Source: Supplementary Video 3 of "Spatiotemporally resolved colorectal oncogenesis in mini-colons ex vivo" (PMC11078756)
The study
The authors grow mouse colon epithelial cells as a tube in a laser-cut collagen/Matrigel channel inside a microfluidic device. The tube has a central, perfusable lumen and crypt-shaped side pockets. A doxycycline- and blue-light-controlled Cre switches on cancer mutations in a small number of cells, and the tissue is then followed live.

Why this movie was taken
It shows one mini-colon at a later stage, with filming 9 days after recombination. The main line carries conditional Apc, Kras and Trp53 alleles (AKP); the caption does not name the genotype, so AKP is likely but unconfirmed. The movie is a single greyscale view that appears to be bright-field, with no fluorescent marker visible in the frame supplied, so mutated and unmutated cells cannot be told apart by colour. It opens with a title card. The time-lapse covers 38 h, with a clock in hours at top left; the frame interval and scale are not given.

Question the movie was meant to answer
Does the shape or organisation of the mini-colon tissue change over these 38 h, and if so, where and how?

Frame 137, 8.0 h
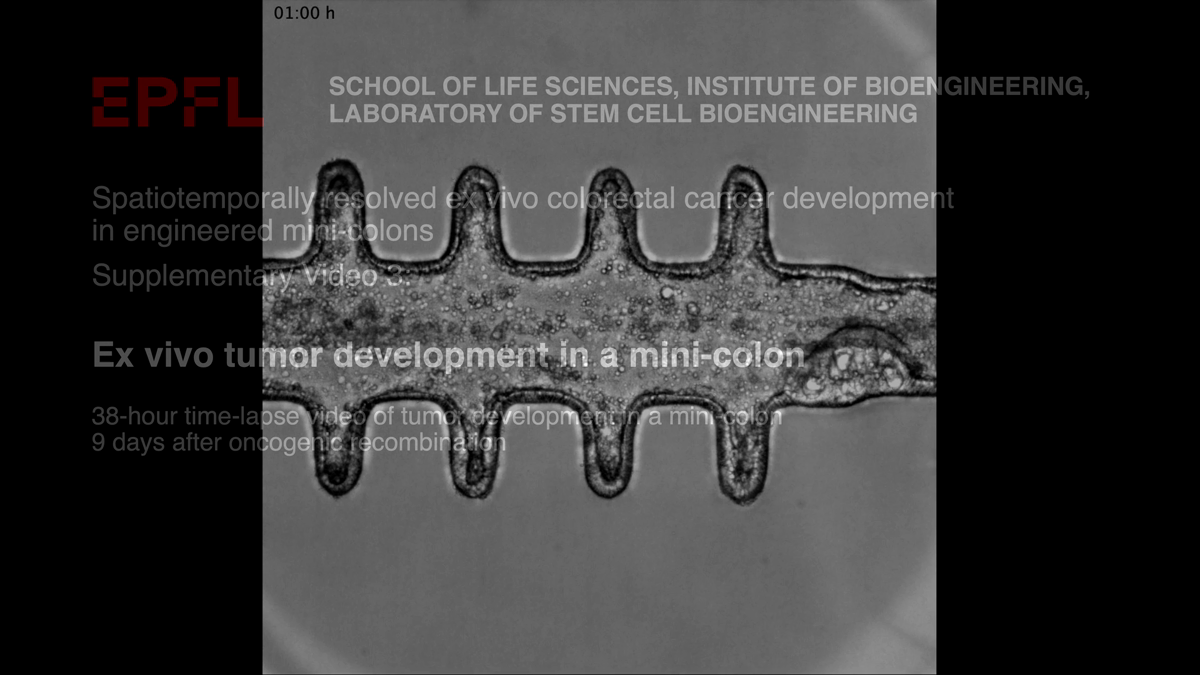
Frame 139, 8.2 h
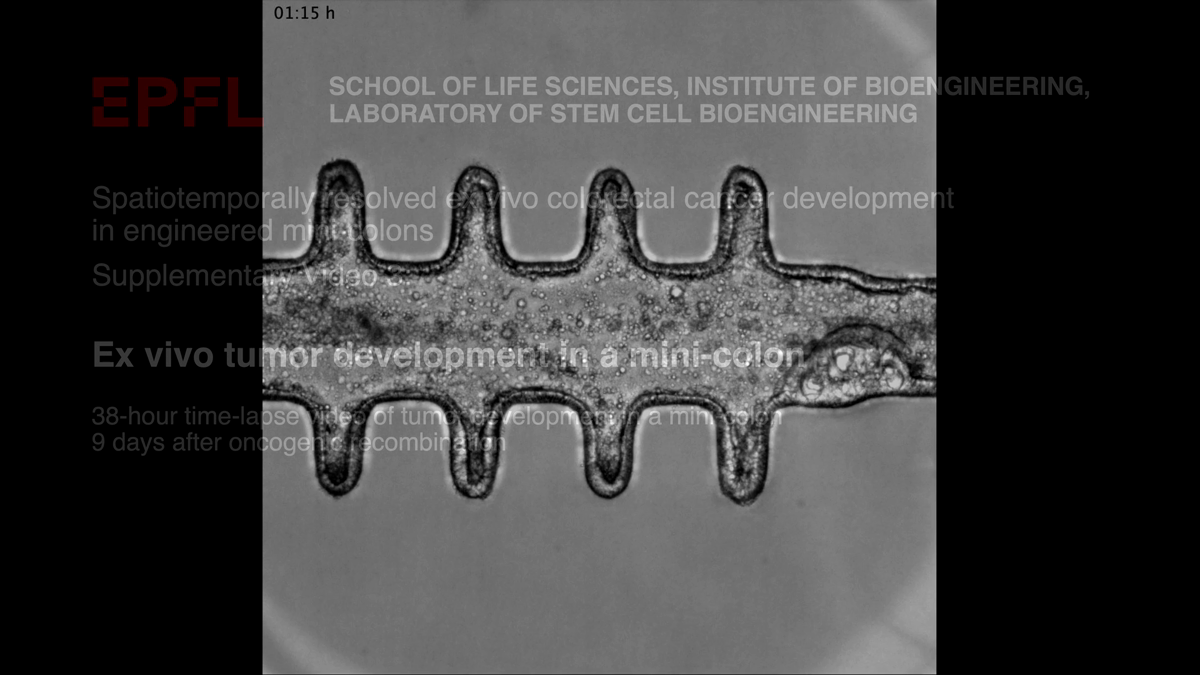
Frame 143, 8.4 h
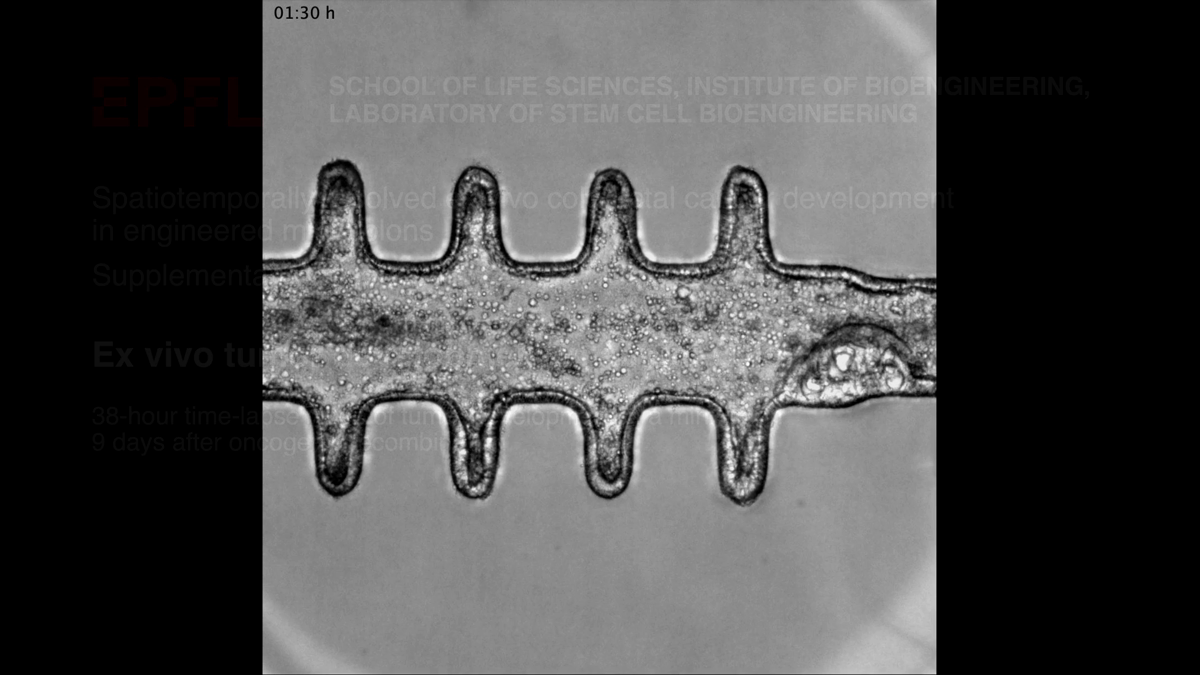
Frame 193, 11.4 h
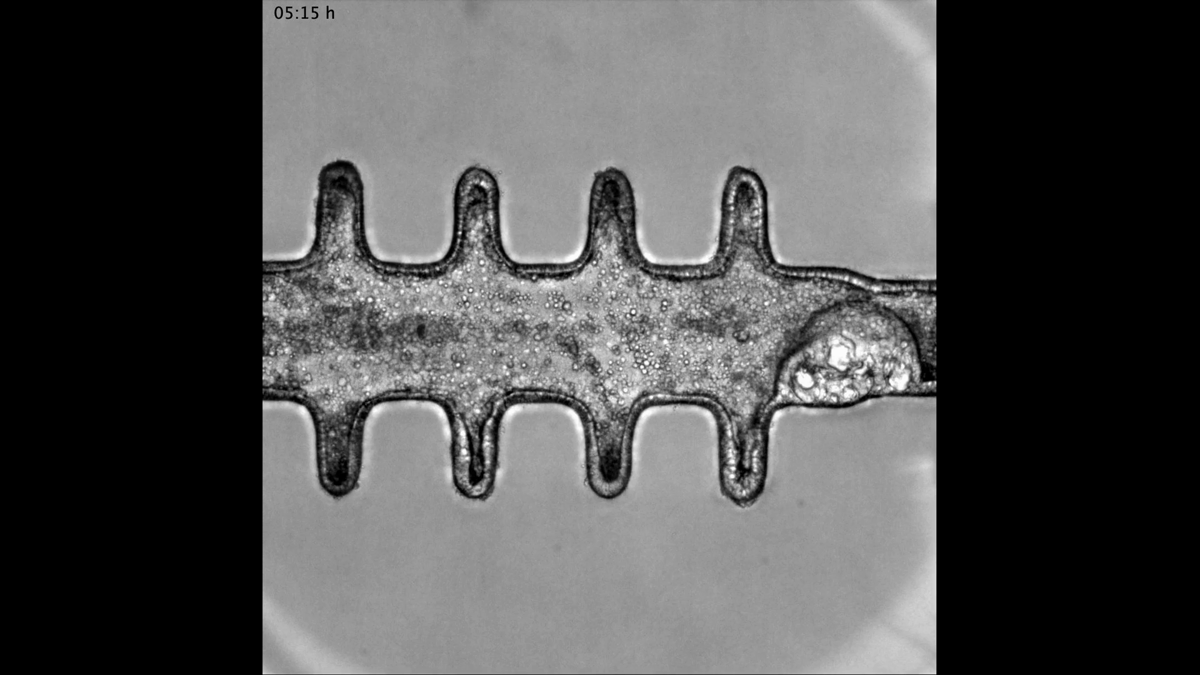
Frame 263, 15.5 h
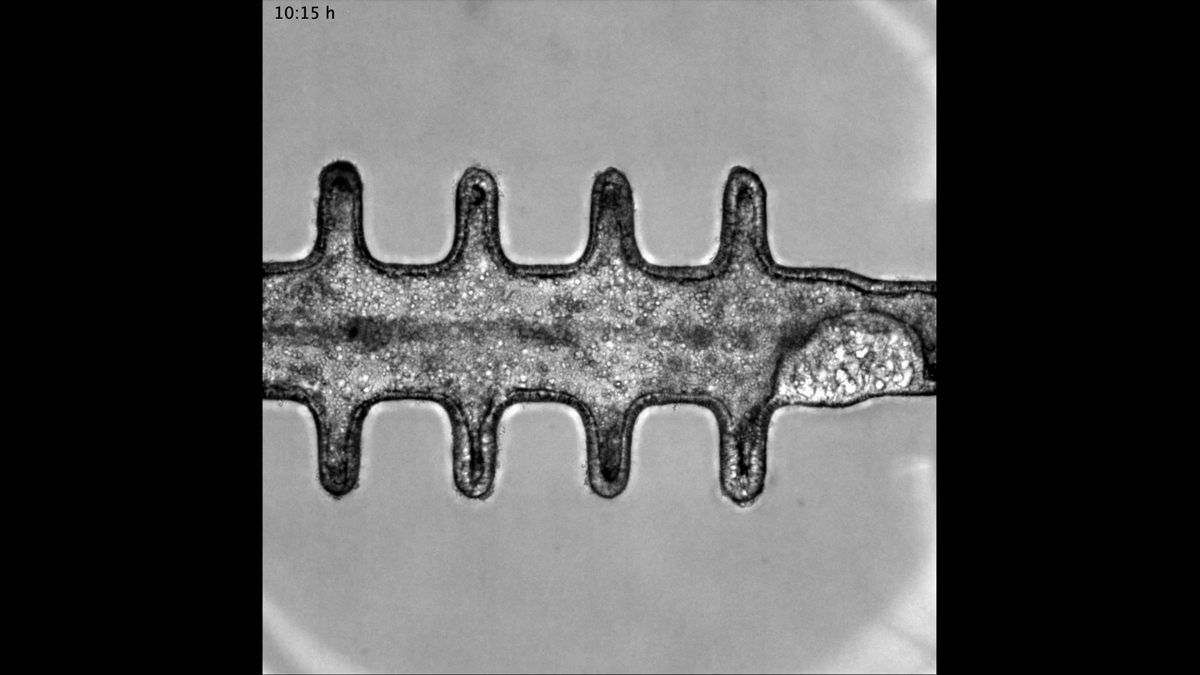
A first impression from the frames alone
The dome may be a fluid-lifted epithelial blister (hemicyst) as well as, or instead of, a secretory tumour cyst. Frames: the dome balloons for about five hours with a smooth, thin free border. A greyer zone opens beneath that border, and the dome then drops abruptly by about two-thirds of its gain between 06:15 and 06:45 on the clock. The gel-side outline under it looks like a thinner line than the epithelium elsewhere. Established knowledge: absorptive epithelial sheets such as MDCK and Caco-2 can pump fluid to their basal side, lift into domes and deflate. Inference: absorption from the main lumen into a space under a poorly attached patch would explain both the fast swelling and the simultaneous thinning of the crypts. The notes consider only secretion into cavities. The two models put the fluid on opposite sides of the epithelium. The vesicles show that the dome is not a simple blister, so a mixed structure is possible.

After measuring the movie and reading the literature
Swelling dome is probably a tumour cyst
One tumour bulge in a lab-grown mouse colon swelled for four to five hours and then suddenly lost about two-thirds of the height it had gained, which fits a fluid-filled cyst inside the tumour better than a sheet of cells lifted off its support, although what drives it was not tested.

The tests that would settle this, markers of cell polarity, tracers and transport inhibitors, do not exist for this dome, so its cause is untested. What follows rests on shape and timing in two domes.

The tissue is a tube of mouse colon cells around an open channel. Beyond the last crypt pair a dome bulges into the channel. The first reader asked whether it is a blister: a sheet pumping fluid beneath itself and lifting off the gel.

The behaviour is real, in one dome. Distinct images come every 15 min. From 01:30 to 05:30-06:15 the top rises about 25 px and outline area grows from 5089 to 8478 px2. By 06:45 it has lost 17 px, two-thirds of the height gain and about half the area gain; about a third of the lost height returns. The grey zone under the cap thickens from 25 to 38-39 px and thins to 28-30 px. Nothing else jumps then.

Two arguments for a blister are weak. The gel-side line is thinner under the dome, but unchanged by filling or collapse, and a thick tumour would look the same. Crypts narrow steadily, with no rebound when the dome falls.

The most useful comparison is Video 2. A smaller dome rises from 50 to 65 px until 08:00. Its round cavity sits on cells continuous with the neighbouring wall. From 08:10 the cavity flattens, the cap becomes a slanting flap, and the gel-side layer stays. That is a cyst within tissue. It is 1 of 2 domes, four days younger, and it empties more slowly, so it supports but does not prove the same for the main dome, where no gel-side cell layer is resolved and no tear is seen.

The source paper fits. Fig. 1b appears to show the very field filmed and marks the dome as mutated tumour; a close-up shows mutated cells inside. Stained tumours have cavities with cells on both sides, though none is known to be this dome at this hour. The authors call tumours of the luminal wall cystic; the passages I read do not describe filling and collapse.

Against a simple leak to the channel, bright areas at left and right grow as the middle shrinks, so fluid may move between cavities. A cyst is my choice (about 75%); a mixed structure (12%) or pure blister (8%) remains. Domes that fluctuate are known. The observation is confirmed, the blister reading is not supported, and this is a modest new case of familiar behaviour.

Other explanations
1. True hemicyst: fluid trapped under a detached sheet (about 8%). FOR: smooth convex cap, swelling then sudden fall, single thin gel-side line; known domes form by apicobasal pumping and contract, presumably by local loss of integrity. AGAINST: gel-side epithelium in Video 2 (1 of 2 domes); tissue on the gel side in stained tumours; GFP cells and vesicles fill the dome. The thin line is also expected of a thick tumour (inference).
2. Mixed: tumour glands plus a basal-side cleft under the cap (about 12%). FOR: the thickening is in the grey zone above the vesicles. AGAINST: nothing shows which membrane faces it. Not excluded.
3. Drift, refocus or medium exchange as sole cause (about 3%). AGAINST: no simultaneous shift or break in lumen pattern. Contact with the opposite wall is a possible trigger: the cap is within about 6 px of it at peak.
4. Absorption coupling dome and crypts: FOR, both change early; AGAINST, crypt narrowing is monotonic through the collapse. This removes support but does not exclude absorption.
Remaining about 2%: other.

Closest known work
PMC11078756 (source; opened in passages and figures): same tumour class and apparently the same specimen; cystic structure reported, fast filling and collapse not described in what I read.
PMC10690596 (opened, passages): nearest known dynamics. MDCK-type domes swell and shrink; contraction is put down, presumably, to local loss of epithelial integrity. Differs: a monolayer lifted from a substrate, not a tumour with internal cavities. Left as new: only that a cystic colon tumour in a mini-colon does something similar over hours, in 2 domes.
PMC12238380 (opened, one passage): faster lumen growth drives lumen fusion; injection collapses epiblast structures. Differs: not colon tumour; no spontaneous deflation in the passage.
PMC11269295, PMC10937908 (abstracts in search only): fluid-driven lumen formation in pancreatic cancer organoids; lumen swelling as a read-out of CFTR-dependent secretion.

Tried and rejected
Drift, repeated frames and brightness as cause of the drop. Gel-side line as blister-versus-cyst test: thinner but uninformative. Crypt-dome coupling: no rebound. Bright-area proxy for cavity volume: affected by optics, only suggestive. Video 2 apex tracker: follows the flap after about 08:10, then debris; used for the rise only. First Video 2 crop missed the dome.

